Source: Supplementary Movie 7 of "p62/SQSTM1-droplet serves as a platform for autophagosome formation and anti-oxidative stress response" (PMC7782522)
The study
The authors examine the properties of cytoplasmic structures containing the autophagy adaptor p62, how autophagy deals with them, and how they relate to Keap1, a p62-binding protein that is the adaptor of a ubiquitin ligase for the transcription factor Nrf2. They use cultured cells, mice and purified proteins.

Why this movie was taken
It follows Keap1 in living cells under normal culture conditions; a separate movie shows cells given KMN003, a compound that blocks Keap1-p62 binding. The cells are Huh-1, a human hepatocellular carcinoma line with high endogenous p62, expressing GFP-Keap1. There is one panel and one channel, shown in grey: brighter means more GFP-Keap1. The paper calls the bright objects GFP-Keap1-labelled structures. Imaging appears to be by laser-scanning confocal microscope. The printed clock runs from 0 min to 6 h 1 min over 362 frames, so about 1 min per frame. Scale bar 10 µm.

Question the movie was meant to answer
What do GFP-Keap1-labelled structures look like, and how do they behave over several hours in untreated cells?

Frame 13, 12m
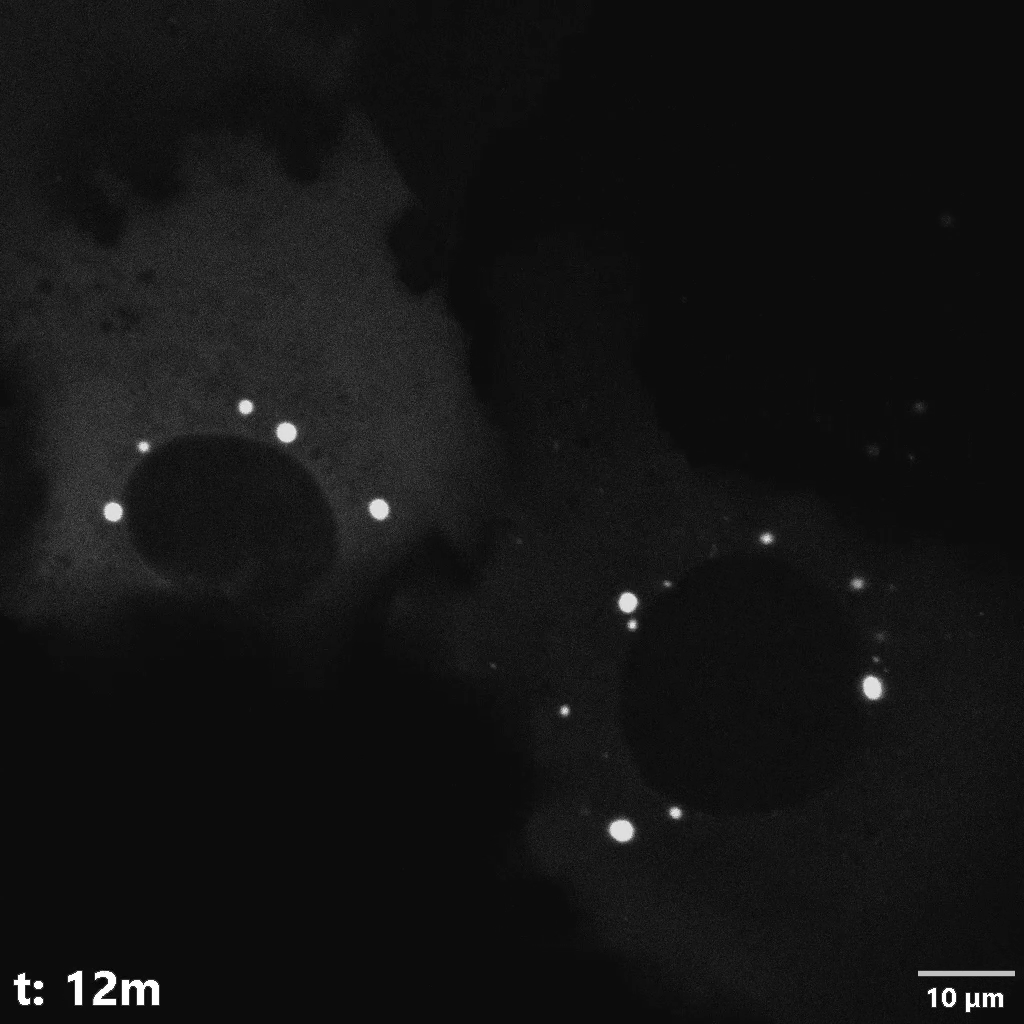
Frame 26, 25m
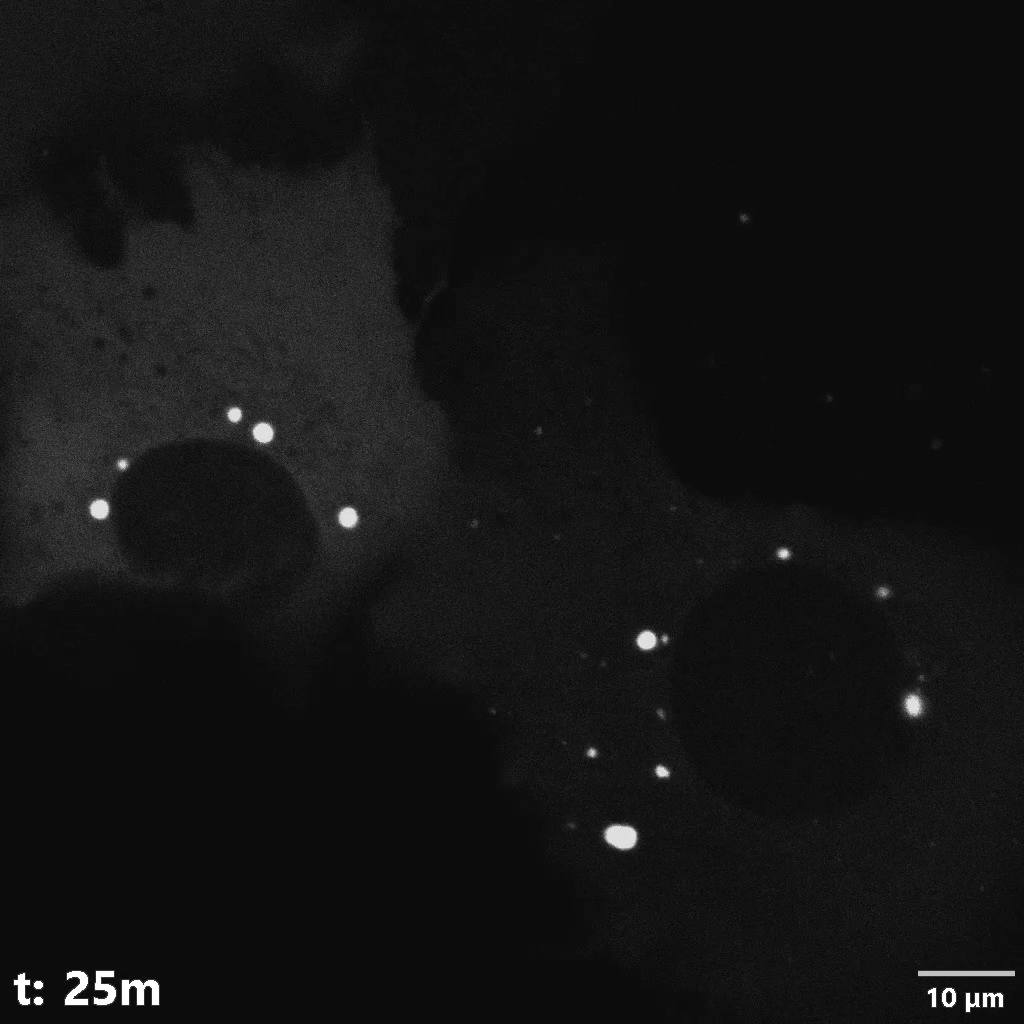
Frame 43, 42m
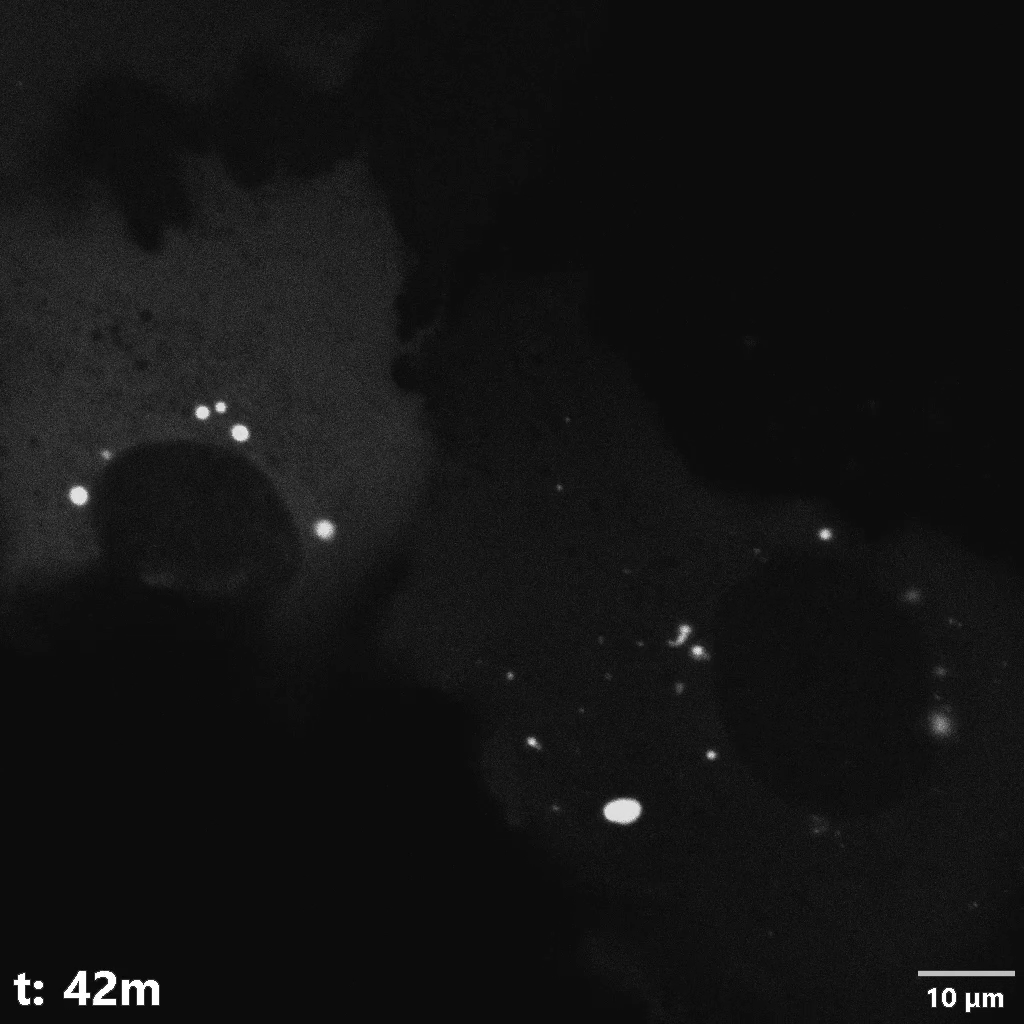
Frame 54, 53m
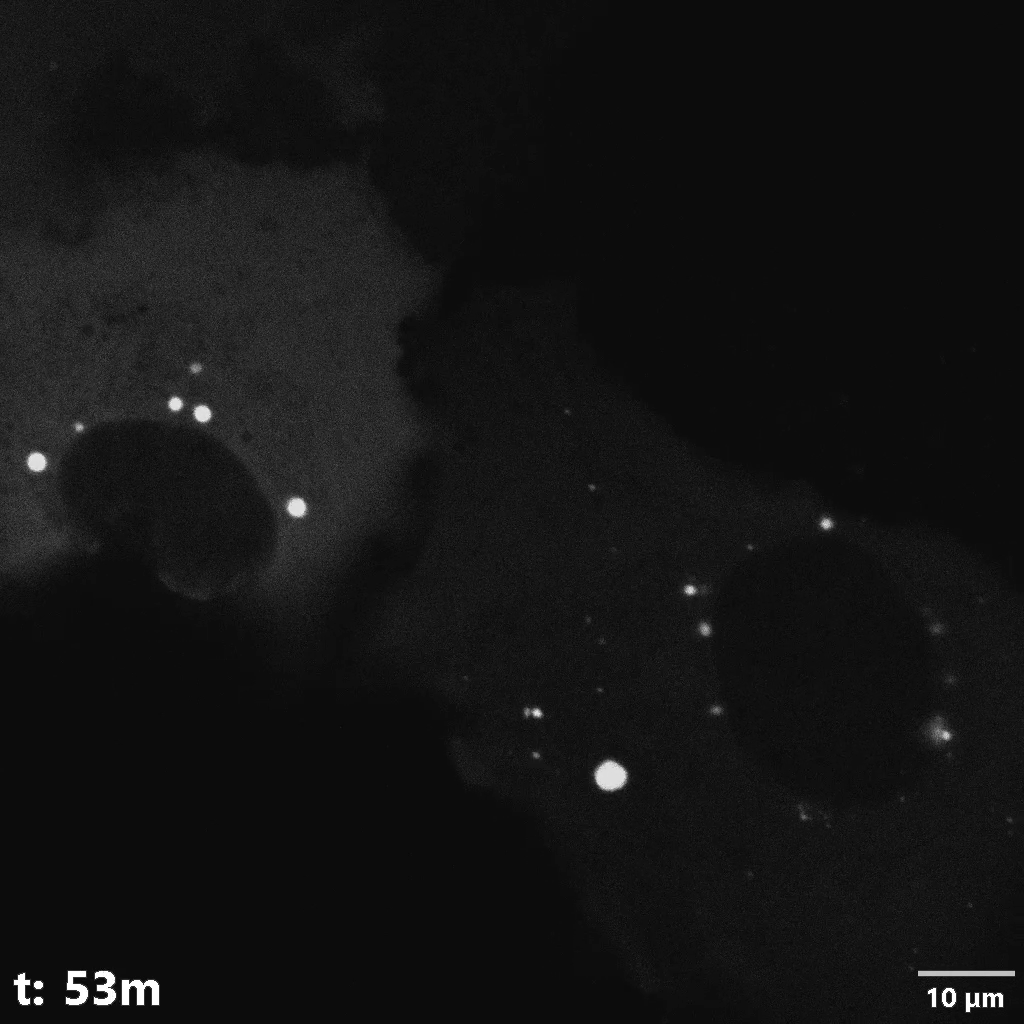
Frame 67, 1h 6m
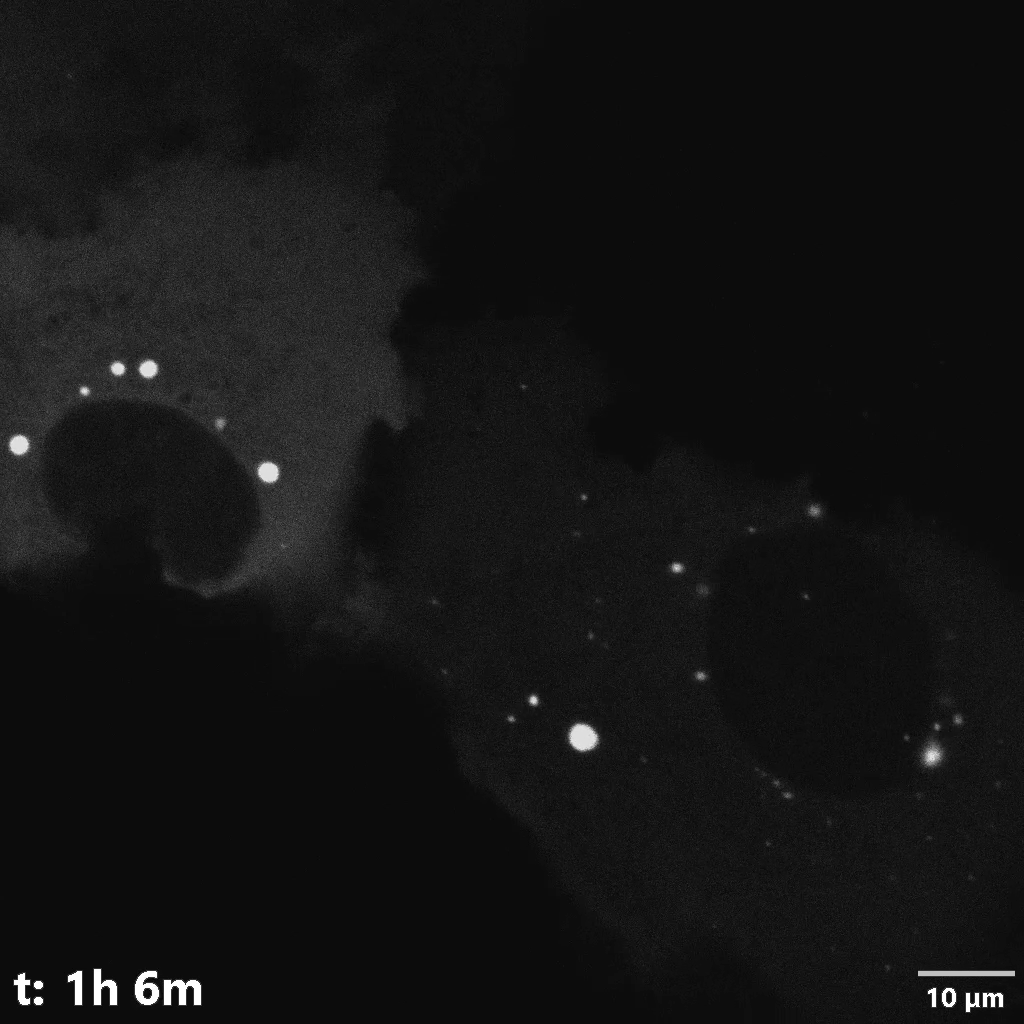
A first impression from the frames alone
One body takes about half an hour to round up, while a fusion in the neighbouring cell rounds in about 2 minutes. Frames: a two-lobed body (from 20 min) becomes an ellipse about 4 µm long and is round only at 53 min. In the other cell a 2.9 µm dumbbell (3h16m) is nearly round by 3h18m. Established: for a simple liquid, rounding time scales linearly with size, so bodies of roughly 3 and 2 µm should differ by about 1.5-fold, not more than tenfold. Inference: Keap1 bodies in the same line may differ widely in viscosity or surface tension, through p62 phosphorylation, ubiquitin load, age or Keap1 content. Otherwise the slow body was held stretched, or was two overlapping bodies.

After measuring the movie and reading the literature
One Keap1 body rounds quickly after long stretching
One protein droplet that seemed to need half an hour to become round in fact first grew longer, stayed long for about 13 minutes and then rounded in about four, so its slow rounding is not evidence that it is much thicker than its neighbours.

The first reader compared one body that seemed to need half an hour to become round with a pair in the next cell that fused and rounded in two minutes, and proposed widely different viscosity or surface tension.

Both are visible. The fast fusion goes from aspect ratio 1.68 to 1.13 in two frames, time constant 0.73 min. The large body in the dim cell is above 1.3 for 26 minutes. But in this one body the time course is not relaxation. It begins round, becomes pear-shaped near frame 20, lengthens to 1.81 at frame 31, stays near 1.5 until frame 44 and only then falls to 1.12 by frame 48, time constant about 2.2 min. During the fall the long axis shortens and the short axis grows at constant area. The result holds at five thresholds.

Probably the same body, broken up at frames 175-180, later rounds from a dumbbell of aspect ratio 1.88 with time constant 2.9 min. The tracker lost it during the break-up, so identity rests on position. A permanently very viscous body should not do this.

What held the body long is untested: there is no z-stack, marker or unclipped intensity. External force is inferred. One neighbour in the same cell divides at frames 30-34, 333 px becoming 175 and 151, which makes forces plausible but does not show them.

Several measurements go against a clean stretch-and-release. Section area doubles during the episode; edge width falls from 3.1 to 2.5 px as the body lengthens; another body in the cell leaves focus; the long axis turns 20-30° as rounding begins; and the body afterwards stays slightly less round (1.15) than before. A second droplet at another height is the main rival.

In GFP-p62 Movie 1, 5 of 8 full-length tracks are non-round for 25-47 min, with contacts between neighbours not excluded; in the main movie it is 1 of 8 above 10 min. Rounding time per diameter differs 2-3.5-fold between the two cells, from one fusion and one body, so a modest material difference remains possible; tenfold is not supported.

The paper calls the structures round and occasionally fusing and gives Keap1 FRAP; the passages, Figs 1 and 6 and supplements searched hold no shape kinetics. PMC13270050, the nearest paper opened, measures surface tension of p62 bodies from boundary fluctuations. What is left as new is small: a single well-resolved case warning that slow rounding need not report material state.

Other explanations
1. A second droplet at another height overlapping or joining slowly (about 0.22; may combine with the best explanation). For: area more than doubles, edge width drops as AR rises, another body leaves focus, interior clipped, dim corner at f44-45. Against: no second outline at any threshold 50-190.
2. A true tenfold difference in viscosity or surface tension (about 0.06). Against: AR rises first; rounding taus in this cell are 2.2 and 2.9 min. For, and much weaker: tau per diameter is 0.37 min/µm in the bright cell (1 event), 0.70 and 1.29 in the dim cell (1 body, 2 events) and 1.8-1.9 in Movie 6, HeLa (1 event). A 2-3.5-fold difference between the two cells is possible but not established; the fast fusion is sampled only once a minute. A gel state that later softened is not excluded.
3. Tumbling of an elongated body (about 0.05). For: the axis turns 20-30° at f42-46. Against: the minor axis rises as the major falls, area constant.
4. Threshold or blur artefact (about 0.02). Against: same AR at five thresholds; the small edge-width change is far too small to make AR 1.5.

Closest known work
Nearest opened: PMC13270050 (passages): p62 bodies in Huh-1; Ser403 phosphorylation changes fluidity, and boundary fluctuations are used to estimate surface tension. Same: cell line, bodies and shape as a mechanical readout. Differs: thermal fluctuations, not elongation and rounding of single bodies. Left as new: one described time course of stretching and quick rounding, and one division, in GFP-Keap1 bodies.
PMC10350833 (passages): p62 S349E with KEAP1 lowers circularity; KEAP1 FRAP t50 8.5 min for S349E, 3.3 for S349A. Already covers the first reader's phosphorylation/Keap1 idea; no fusion kinetics in the passages read.
PMC8649403 (passages): circularity, occasional fusion and FRAP of mutant p62 droplets.
PMC5939046 (passages): p62 body fusion, sphericity, FRAP.
Search abstracts only, not opened: PMC8514506 (fusion dynamics of viscoelastic condensates); PMC9106579 (microtubules adhere near stress granules).

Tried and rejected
Single-exponential rounding from f21 or f31 (tau 43±88 and 17±9 min): rejected as a description. Threshold artefact: rejected. Pure tumbling: unlikely from the axis lengths, though the axis does turn. Shape noise: two bright-cell bodies tracked over f1-100 have mean AR 1.13±0.06 and 1.09±0.09, below the plateau of 1.5. First track failed, rerun. First Movie 6 track empty, rerun. A right-hand body appears to split at f248-250 but sits at the crop edge and was not measured. My earlier statements that the long axis stayed fixed until rounding and that edge width was stable were too strong and are corrected here.

